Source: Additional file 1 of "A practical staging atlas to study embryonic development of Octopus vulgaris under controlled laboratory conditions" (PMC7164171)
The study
The authors incubate common octopus eggs without the mother, in a standalone artificial seawater system at 19 °C, and describe embryonic development with bright-field and light sheet imaging to make a staging atlas.

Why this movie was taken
It accompanies the description of live embryos in their eggs. It shows one untreated embryo at Stage XI (organogenesis), unstained, so colours are natural. One panel; no labels, clock or scale bar. The egg is about 2.5 mm long and 1 mm wide, with a transparent chorion drawn out at one end into a stalk (the thread at the top). At this stage the mantle is at the stalk side and the large external yolk is towards the opposite end; the retina of the eyes is pigmented, and arm buds are raised from the yolk. Playback is 8 times real speed; about half of the 919 frames are distinct. The frame interval and the microscope used for this movie are not stated (still images were taken on a stereomicroscope).

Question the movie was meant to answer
Does the embryo's position, orientation or shape within the egg change over the time filmed, and if so, how?

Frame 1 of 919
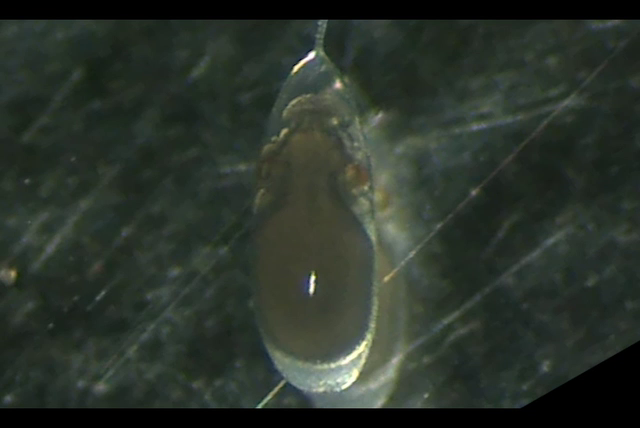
This is an octopus embryo midway through organogenesis, still drawing on a yolk far larger than its own body. The mantle forms a shallow cap facing the chorion's stalk. Below it, at the embryo's flanks, one eye shows clear red-brown retinal pigment and its partner is only faintly visible, so the head is probably turned slightly about the long axis. Pale swellings beneath the eye are probably arm buds. The yolk narrows as it passes through the head region and widens into the external sac, which occupies most of the egg.

In cephalopods generally, a cellular envelope encloses this yolk. Its contractile cells squeeze the sac and move fluid through blood spaces before the hearts take over, while surface cilia can turn the embryo in its perivitelline fluid. Octopus embryos also reverse end for end, early in development and usually again before hatching; the mantle's position fits the interval between the two.

The movie asks whether the embryo shifts, turns or changes shape in the egg. Now the sac is smoothly rounded, with no obvious constriction, and fluid-filled space remains at both ends of the chorion. One frame cannot show whether the envelope is relaxed or the embryo is rotating.

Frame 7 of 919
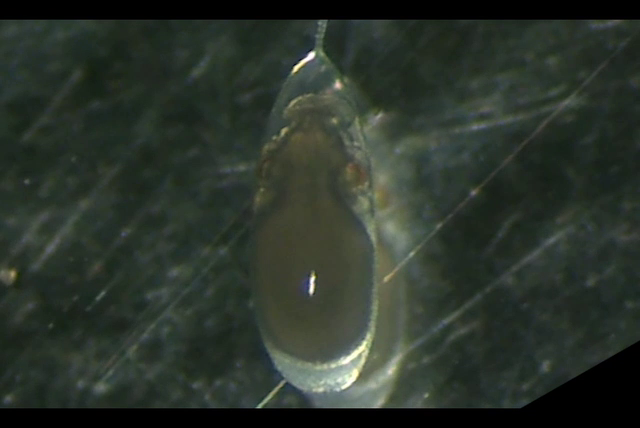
The embryo largely holds its position and shape, but it may be starting a slow turn about its long axis. The pigmented retina sits very slightly nearer the midline, with less red showing at its outer edge, and the pale swelling on the opposite flank, probably an arm bud, looks different in outline. The chorion and stalk stay still, so drift of the whole egg would not explain this. Cilia beating against the perivitelline fluid could turn the whole embryo this way, although the cilia cannot be seen. The shift is small enough that a local contraction of the head tissue, or a slight tilt, remains possible.

The yolk sac keeps its rounded outline and shows no travelling constriction, and its far end moves too little to count as a contraction. The mantle still faces the stalk, so there is no sign of end-for-end reversal. If this is rotation, the eye and arm buds should keep shifting together in a consistent direction.

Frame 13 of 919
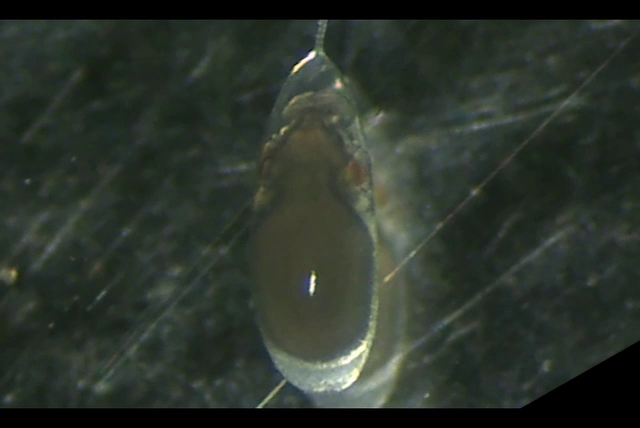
The embryo keeps essentially the same position, and its slow turn, if it continues, is barely detectable over so short an interval. The pigmented retina sits a trace nearer the midline than before and fills more of the eye we see, but the shift is hardly larger than the variation between neighbouring frames. An eye this close to the flank should move little at first, because it is passing round the edge of the head, so the fact that both eyes stay at the flanks does not argue against a turn about the long axis. A drift this slow could come from surface cilia, which cannot be seen.

The yolk sac shows no travelling constriction, but its edge draws back slightly from the far corner on the clear-eyed side, so the pale rim there is a little thicker. The contractile envelope may be tightening at that corner, although one small change cannot establish a contraction. The mantle still faces the stalk.

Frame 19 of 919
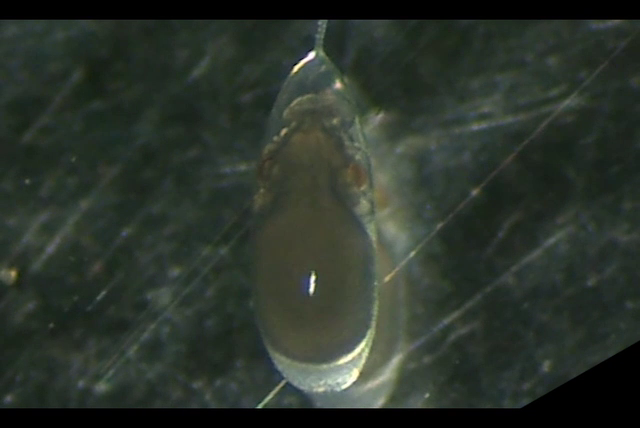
The yolk sac is making a small local shape change while the head continues its slow turn. At the far corner, on the side of the clearly pigmented eye, the yolk bulges outward and the pale rim becomes narrower and smoother. At the same time the same flank nearer the head is drawn slightly inward. The chorion and stalk stay in place, so this belongs to the embryo rather than to the egg. A whole-body roll or sideways shift should move this edge one way along its length, so opposite changes at two places fit the contractile yolk envelope better: its cells have probably relaxed at the far corner while still tightened higher up.

The pigmented retina is again very slightly nearer the midline, in the same direction as before, and both eyes remain at the flanks. Two neighbouring regions in opposite phases could be part of a travelling contraction, but travel is not yet shown. If it is one, the bulge should move along the flank next. The mantle still faces the stalk.

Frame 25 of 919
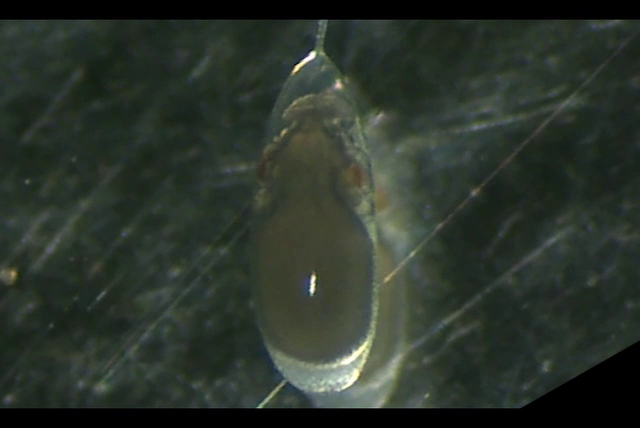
The embryo continues to turn slowly about its long axis, and a bulge of yolk passes along the sac. The clearly pigmented retina lies nearer the midline again, although the egg itself shifts very slightly the other way, and its changes since the first frame all run in one direction. A trace more pigment shows in the partner eye at the opposite edge of the head. This fits a slow one-way turn, as ciliary beating could produce, better than rocking. Which way the near face is moving is still uncertain, because an eye at the flank could be passing over the near or the far side.

At the sac's far corner the pale rim has thickened and roughened again as the yolk edge drew back, while the flank nearest the head, indented a moment ago, has begun to fill out. The change seems to have passed from the corner toward the head within a few frames, which is the first hint of a contraction wave in the yolk envelope rather than a shape change of the whole sac. One passage does not establish a rhythm. The mantle still faces the stalk.

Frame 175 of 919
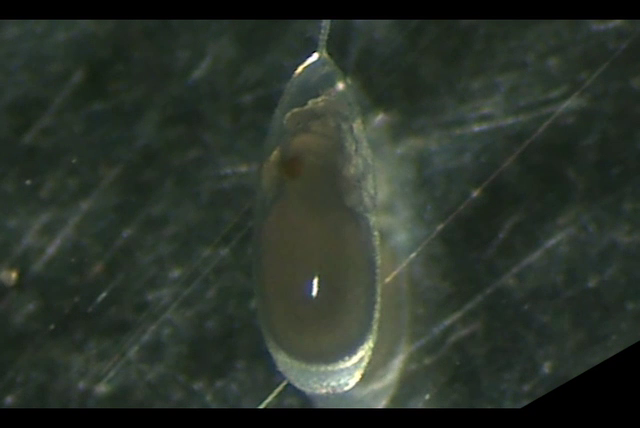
The embryo has clearly turned about its long axis, by roughly a sixth of a turn. The clearly pigmented eye of the opening view slid inward at its flank and faded, hidden behind the opaque yolk and head as it passed round to the far face. Meanwhile its partner, at first only a trace at the opposite margin, came round onto the broad face of the head. The two eyes moved in opposite directions across the view, as they should on the near and far faces of a rotating body, so the near face is moving from the partner's flank toward the flank where the clear eye began. The mantle cap is seen from a new, lopsided angle. The mantle still faces the stalk and the whole egg has shifted far less than the eyes, so this is rotation inside the egg, not reversal. The turn is slow and steady, about one-twentieth of the head's width per contraction cycle. Surface cilia probably drive it.

The yolk envelope meanwhile contracts in waves. On the flank opposite the visible eye, its pale granular rim thickens near the sac's far end; the thickening travels toward the head, slightly indents the yolk, then fades. In the same cycle the thinning that follows also starts at the far end and reaches the flank near the head several frames later. This is probably peristalsis, moving fluid in the blood spaces along this side of the sac toward the embryo.

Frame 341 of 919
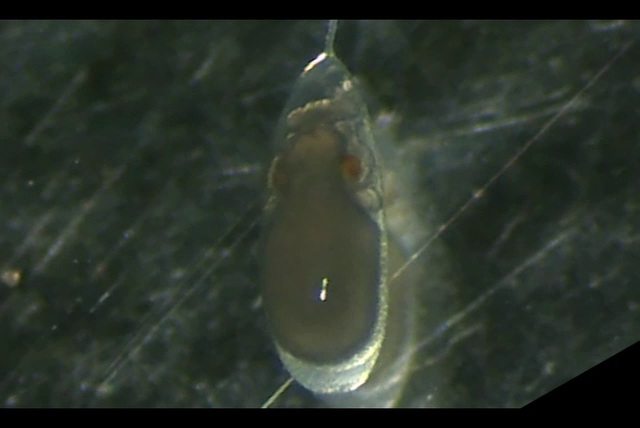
The embryo has kept turning slowly about its long axis. The eye that lay on the broad face of the head has moved steadily across that face to the opposite flank, and during the last contraction cycle it still edges outward while its partner emerges on the other side. This coordinated shift is rotation, with the near face moving toward the clearer eye, as before. The whole egg has also drifted a little the same way, which adds to the apparent shift of the eye but is too little to explain it. Surface cilia remain the probable drive. The mantle still faces the stalk, so there is no reversal.

The yolk envelope is still contracting rhythmically. Along the clearer-eyed flank its granular rim thickens, thins from the far end as the thickening passes headward, then thickens again from that end. This repeat supports peristalsis, probably moving fluid through the blood spaces. Rotation continues throughout, while the contraction changes the sac's outline only locally and reversibly.

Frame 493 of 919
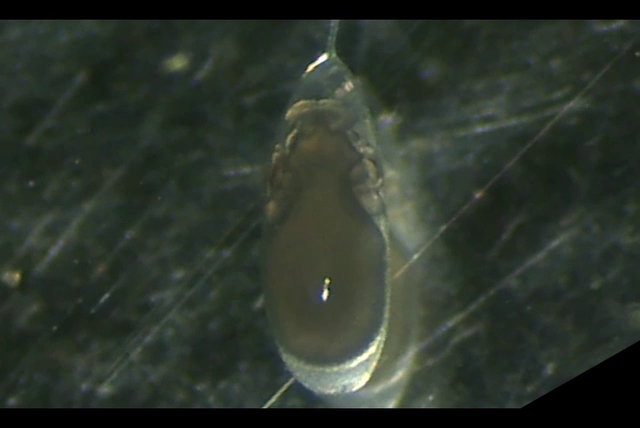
The embryo has turned further about its long axis in the same direction, by roughly a sixth of a turn. The eye that sat just inside the flank, facing us, has moved out to the edge. During the last cycle its retina shrinks from a thin sliver of pigment to almost nothing as it passes round the side. The opposite eye also lies at its margin, and the bud below it, probably an arm bud, becomes clearer and edges inward. We now view the head nearly squarely between the eyes, with probable arm buds on both flanks and a broader mantle rim. These coordinated shifts fit rotation better than growth, and cilia remain the likely drive.

The yolk envelope is still active. Late in the cycle the yolk bulges and the rim thins along the visible flank and at the far corner almost together, the flank leading slightly, while the rim beside the arm bud thickens. The earlier headward travel is no longer seen on this side. The turn has brought a different part of the sac into profile, so the wave may run differently on different faces of the sac, or it may be crossing this side-on part nearly all at once. The mantle still faces the stalk, so there is no reversal.

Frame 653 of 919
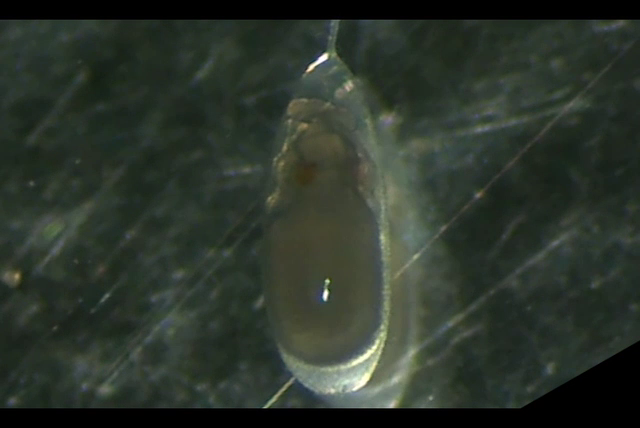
The embryo has rotated further about its long axis, by roughly another sixth of a turn, bringing one pigmented retina from the flank onto the near face of the head. Within the last cycle that retina still creeps toward the midline, while its partner, which has passed round the opposite edge, slides back along the far face and grows fainter behind the head. The near face therefore moves in the same direction as before. The mantle rim looks narrower and lopsided, and the probable arm buds seen on both flanks no longer stand out as a pair. Sustained, one-way turning supports ciliary drive over rocking, but no cilia are resolved.

The yolk envelope keeps contracting, but on the flank now in profile the wave runs away from the head. Late in the cycle the yolk bulges and the rim thins first on the upper flank and then at the far corner, while the upper flank is already thickening again. On the opposite face, seen in profile earlier, the wave ran headward. One wave fixed in the embryo, passing down one face, round the sac's far end and up the other, would explain both. In another octopus, yolk-sac contractions begin dorsally and disappear ventrally (PMC12649247), which would fit such a path. The mantle still faces the stalk, so there is no reversal.

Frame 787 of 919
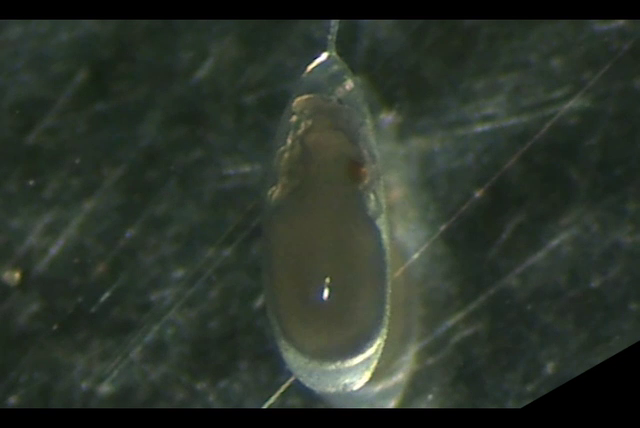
The embryo has carried one pigmented retina across the near face of the head, from short of the midline to near the opposite flank. This is the same direction as before, and the partner eye that was fading on the far side is now out of sight. During the last cycle the retina still edges outward, and a pale swelling just below it, probably an arm bud, comes into profile. The crossing covers about a seventh of a turn, and the other eye's earlier crossing took a similar number of frames. Slow, one-way rotation of this kind favours ciliary drive, although the cilia are not resolved. The eye now advances unevenly within each contraction cycle, so the contraction may nudge the head as it passes.

The yolk envelope keeps its rhythm, and the wave still runs away from the head on this flank. Early in the cycle the bulge of yolk moves from below the eye down to the far corner, and the rim thickens again behind it, first near the arm bud and last at the corner. As the cycle ends, a new bulge appears high on the flank. The sac otherwise keeps its shape, and the mantle still faces the stalk, so the embryo's long axis has not reversed.

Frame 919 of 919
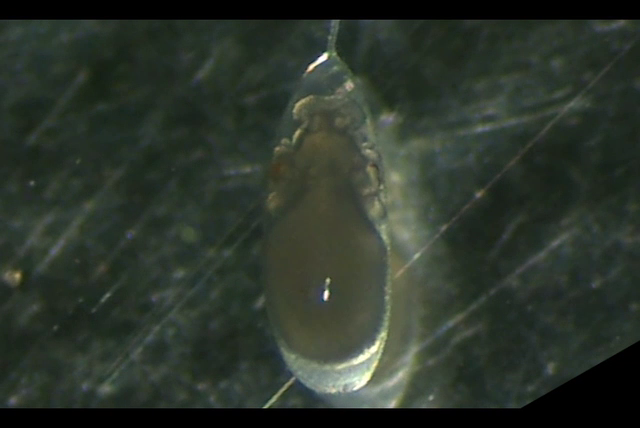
The embryo has kept turning about its long axis, carrying the eye that was nearing the flank round the edge of the head. During the last cycle its retina shrinks from a sliver of pigment to almost nothing, while the partner's pigment stays faintly visible at the opposite margin. We again look between the eyes, with probable arm buds on both flanks and a broad mantle rim. When I described a similar view before, the other eye was disappearing at this edge, so we now see the opposite face of the head after about half a turn. Paired swellings show beneath the mantle rim; these may be gill buds, which would make this the ventral face. The slimmer yolk neck is probably this new view, not squeezed yolk.

The yolk envelope still contracts. The rim is thick at the far corner, thins there at almost the same moment as the flank above, then thickens again. The clear travel away from the head has been lost as this part of the sac left the profile, just as the headward travel was lost half a turn earlier.

Over the movie, then, the embryo rotates slowly one way, just short of one full turn, probably by cilia, while rhythmic contraction waves reversibly reshape the yolk sac. The mantle still faces the stalk, so no reversal occurs.

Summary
The mid-organogenesis embryo lives on a large external yolk enclosed by a contractile cellular envelope. Two movements run together. First, the embryo turns slowly and one way about its long axis. The eye that is clear at frame 1 passes to the far face and fades by about frame 109, while its partner comes onto the near face of the head by 175, reaches the flank by 341 and is nearly hidden by 493. The first eye then returns, is on the near face at 653, near the opposite flank at 787 and almost gone by 919. A full turn takes roughly 970 frames, so the movie covers just under one. Ciliary beating is the likely drive but is not resolved. Second, the yolk sac's rim thickens and thins every 24 frames or so, 38 times. The wave runs headward on the flank seen in the first half and away from the head on the flank seen after about frame 490. A single wave going down one face of the sac, round its far end and up the other explains this. In another octopus such contractions begin dorsally and disappear ventrally, before the heart is active (PMC12649247). The mantle faces the stalk throughout.

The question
The movie answers this clearly for orientation. The embryo rotates about its long axis inside the chorion, and both eyes can be followed across the near face of the head without a break from frame to frame. Position along the egg hardly changes: the yolk's far end stays within about 1% of the egg's length, and there is no end-for-end reversal. The larger sideways shift, about a tenth of the egg's width, belongs to the whole egg, including its stalk. Shape changes locally and reversibly: a bulge of yolk and a thickened rim pass along the sac once per cycle. Apparent changes in mantle and neck shape mostly reflect the turning view.

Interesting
1. The envelope's rhythm is nearly constant, about 25 frames per cycle early, 23 in the middle and 24 late, suggesting a pacemaker in the yolk envelope. I am confident of this: the still background has no 24-frame rhythm, and the video's own compression pulse is 30 frames. Calcium imaging and changes of temperature would test the pacemaker.

2. The wave seems to circulate round the sac rather than start at its far end. Its direction on the visible flank changes with the embryo's turn, and in the authors' separate movie of a Stage XI embryo a contraction also passes from one flank across the far end to the other. I am fairly sure of the path, less sure that it runs from dorsal to ventral here. Filming both flanks of embryos of known orientation, or ablating the envelope locally, would test it.

3. The embryo keeps turning one way while the envelope contracts, suggesting a separate ciliary motor, perhaps with fixed handedness. I am sure of the direction but not of the motor: in the second half the eye advances in steps at the contraction rhythm, so the wave at least nudges the head and might help to turn it. Handedness is a guess from one embryo. Filming many embryos, tracking beads in the perivitelline fluid, and blocking cilia or muscle separately would test this.

